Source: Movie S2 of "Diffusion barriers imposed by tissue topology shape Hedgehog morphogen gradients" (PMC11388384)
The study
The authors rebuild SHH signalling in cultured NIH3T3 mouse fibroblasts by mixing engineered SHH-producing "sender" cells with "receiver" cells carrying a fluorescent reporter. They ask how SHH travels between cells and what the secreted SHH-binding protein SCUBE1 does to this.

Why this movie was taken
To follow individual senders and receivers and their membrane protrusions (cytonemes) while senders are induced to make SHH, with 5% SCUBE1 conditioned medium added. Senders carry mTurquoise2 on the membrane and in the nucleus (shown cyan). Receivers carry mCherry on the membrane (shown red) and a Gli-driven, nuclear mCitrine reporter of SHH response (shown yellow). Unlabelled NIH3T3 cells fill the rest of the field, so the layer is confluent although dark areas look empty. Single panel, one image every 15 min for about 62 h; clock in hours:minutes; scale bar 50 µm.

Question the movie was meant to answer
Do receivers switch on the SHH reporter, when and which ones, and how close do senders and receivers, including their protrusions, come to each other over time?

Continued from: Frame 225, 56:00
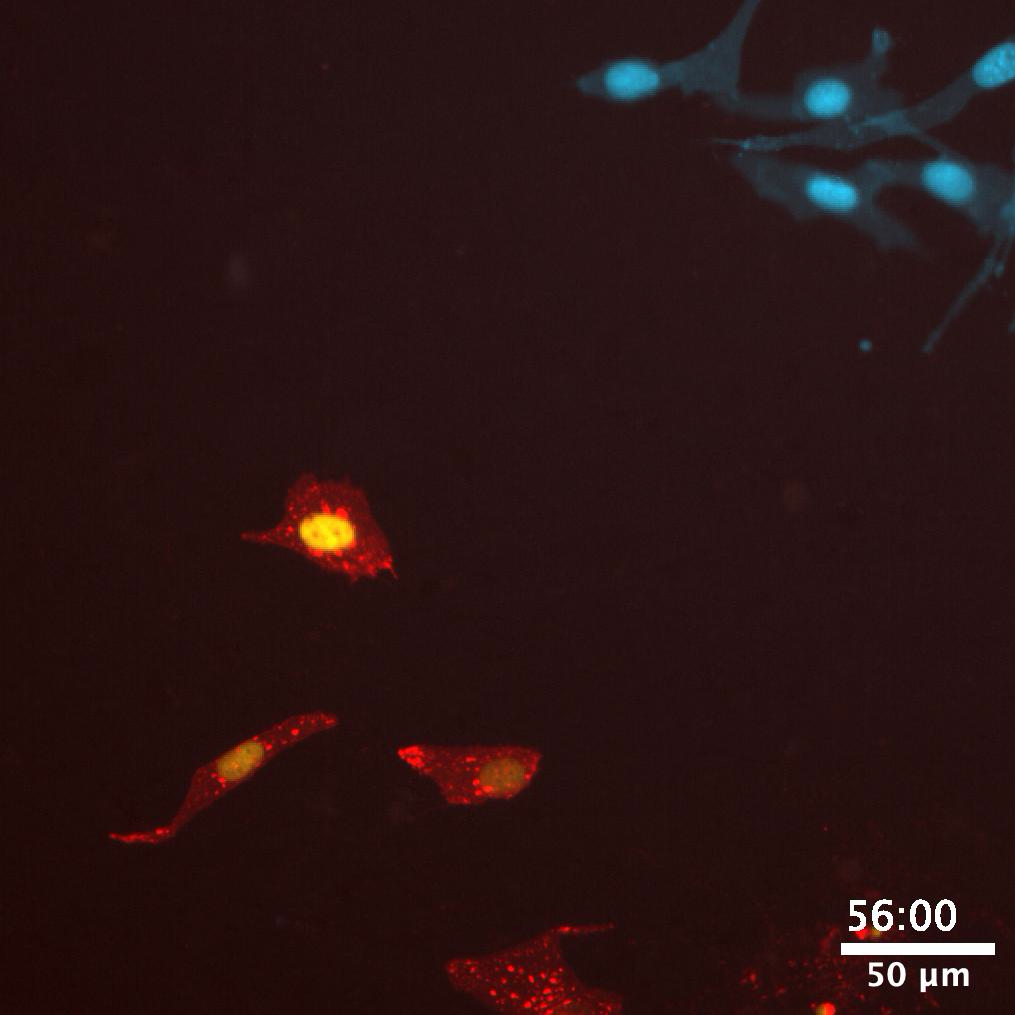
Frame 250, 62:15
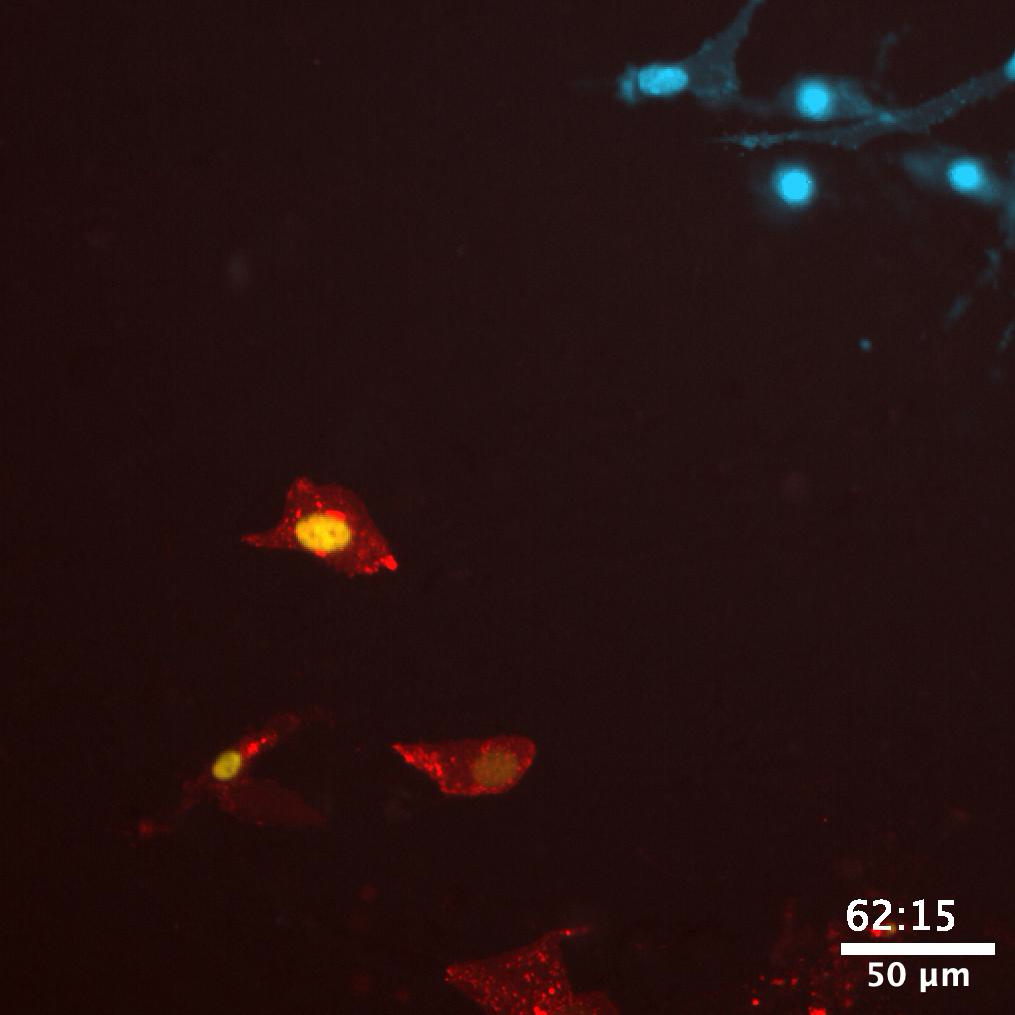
The right daughter puts out a very thin mCherry-labelled thread, roughly 70 µm long, at 57:15. It is absent at 57:00, a shorter, broken-looking remnant at 57:30 and gone by 57:45. It runs beside the senders rather than straight at them, and its visible end is still about 140 µm from the nearest sender tip, so it makes no seen contact. It does show that long, cytoneme-like protrusions can come and go between 15-minute images, and so limits what 'no contact' can mean.

Several cells then appear to die. The left daughter blebs at 60:45, and by 61:15 its nucleus has lost about a third of its area and looks brighter while its mCherry-labelled body breaks down. Its total mCitrine does not rise, so existing reporter was concentrated, not newly made. One sender collapses around a round nucleus between 60:30 and 61:15 and remains undivided an hour later, whereas senders dividing earlier had two nuclei within about half an hour of rounding. Another sender's nucleus compacts by 61:45, and two more draw in at 62:15. Shared stress, such as exhausted medium or light damage, is likelier than mitosis.

The upper receiver stays intact and strongly mCitrine-positive, though it and the right daughter keep dimming. The nearest visible sender tips end about 150–155 µm from the upper receiver: strong activation without visible contact, consistent with SCUBE1-assisted soluble SHH, though there is no no-SCUBE1 control here.

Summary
SHH made by induced senders must leave their membranes, cross the layer and inhibit Patched on receivers, freeing Smoothened to activate Gli and the nuclear mCitrine reporter. In other work, SCUBE proteins are proposed to keep the lipid-modified ligand soluble (PMC12881369). Here receivers stayed near baseline for about 23 h, while ligand production, accumulation and reporter synthesis probably caused the delay. The first visible sender divided at 09:15–10:00, and divisions at about 34:00 and 37:15–38:15, with one arrival, gave five visible senders by 40:00. One receiver divided at 20:30–21:00. The upper receiver, which never visibly divided, began to rise around 23:30, was strong by 32:00 and levelled off from about 36:30, partly at the display's ceiling. Both daughters of the divided receiver left baseline at about 31:00–32:00: the left rose roughly sevenfold to a peak near 42:00, her sister only about 2.4-fold, peaking near 47:00. All three then dimmed slowly, through reporter loss or bleaching. Both cell types kept extending and retracting protrusions without steady advance toward each other. The lower right receiver contracted and fragmented from 37:00, and several cells collapsed after 60:15.

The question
Partly. Receivers do respond, but selectively: the upper one strongly (32:00 and 48:00, against 00:00 and 16:00), the left daughter moderately and the right daughter weakly (48:00). The lower central receiver showed no rise up to about 33:00, before its nucleus mostly left the field. The lower right one, partly behind the clock, showed none up to 36:00, before it died. The closest visible sender and upper-receiver tips stayed about 130–175 µm apart, including before activation; the left daughter responded about 200 µm from visible sender tips. No sender-receiver contact appeared, although contacts between senders and between receivers did. This favours soluble SHH. It does not prove it: cytonemes too thin to resolve, brief contacts between 15-min images and senders outside the field remain possible. SCUBE1's contribution cannot be judged without a matching untreated movie.

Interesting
1. Sister receivers start responding at nearly the same time but reach very different levels (40:00, 48:00), and the weaker one lies nearer the visible senders. In other work, the sister inheriting the older mother centriole regrows its cilium and responds first (PMC3491994); that predicts a timing difference more than this lasting difference in strength, so reporter silencing or cell-cycle state are also candidates. The difference is certain, its cause unknown. Add a live cilium and cell-cycle marker, and test whether weak cells respond to saturating SHH or a Smoothened agonist.

2. A receiver made a roughly 70 µm thread that lasted no more than about 30 min (57:15). I saw only this one, long after activation and without sender contact, but earlier ones could have fallen between images or below detection. Image every minute with a brighter membrane label before 24 h.

3. Receiver mCherry changes from a bright, broad membrane label to dimmer cells dotted with puncta (00:00 versus 48:00). Membrane protein may be accumulating in endosomes or lysosomes, although the saturated early display could hide puncta and bleaching could reveal them. The explanation is a guess. Label lysosomes and compare with cells imaged rarely.

4. Senders and a receiver collapse within about two hours (62:15), suggesting shared stress from exhausted medium or light. I am confident of death in the receiver, less so in the senders. Use a death dye, refreshed medium and unilluminated fields.

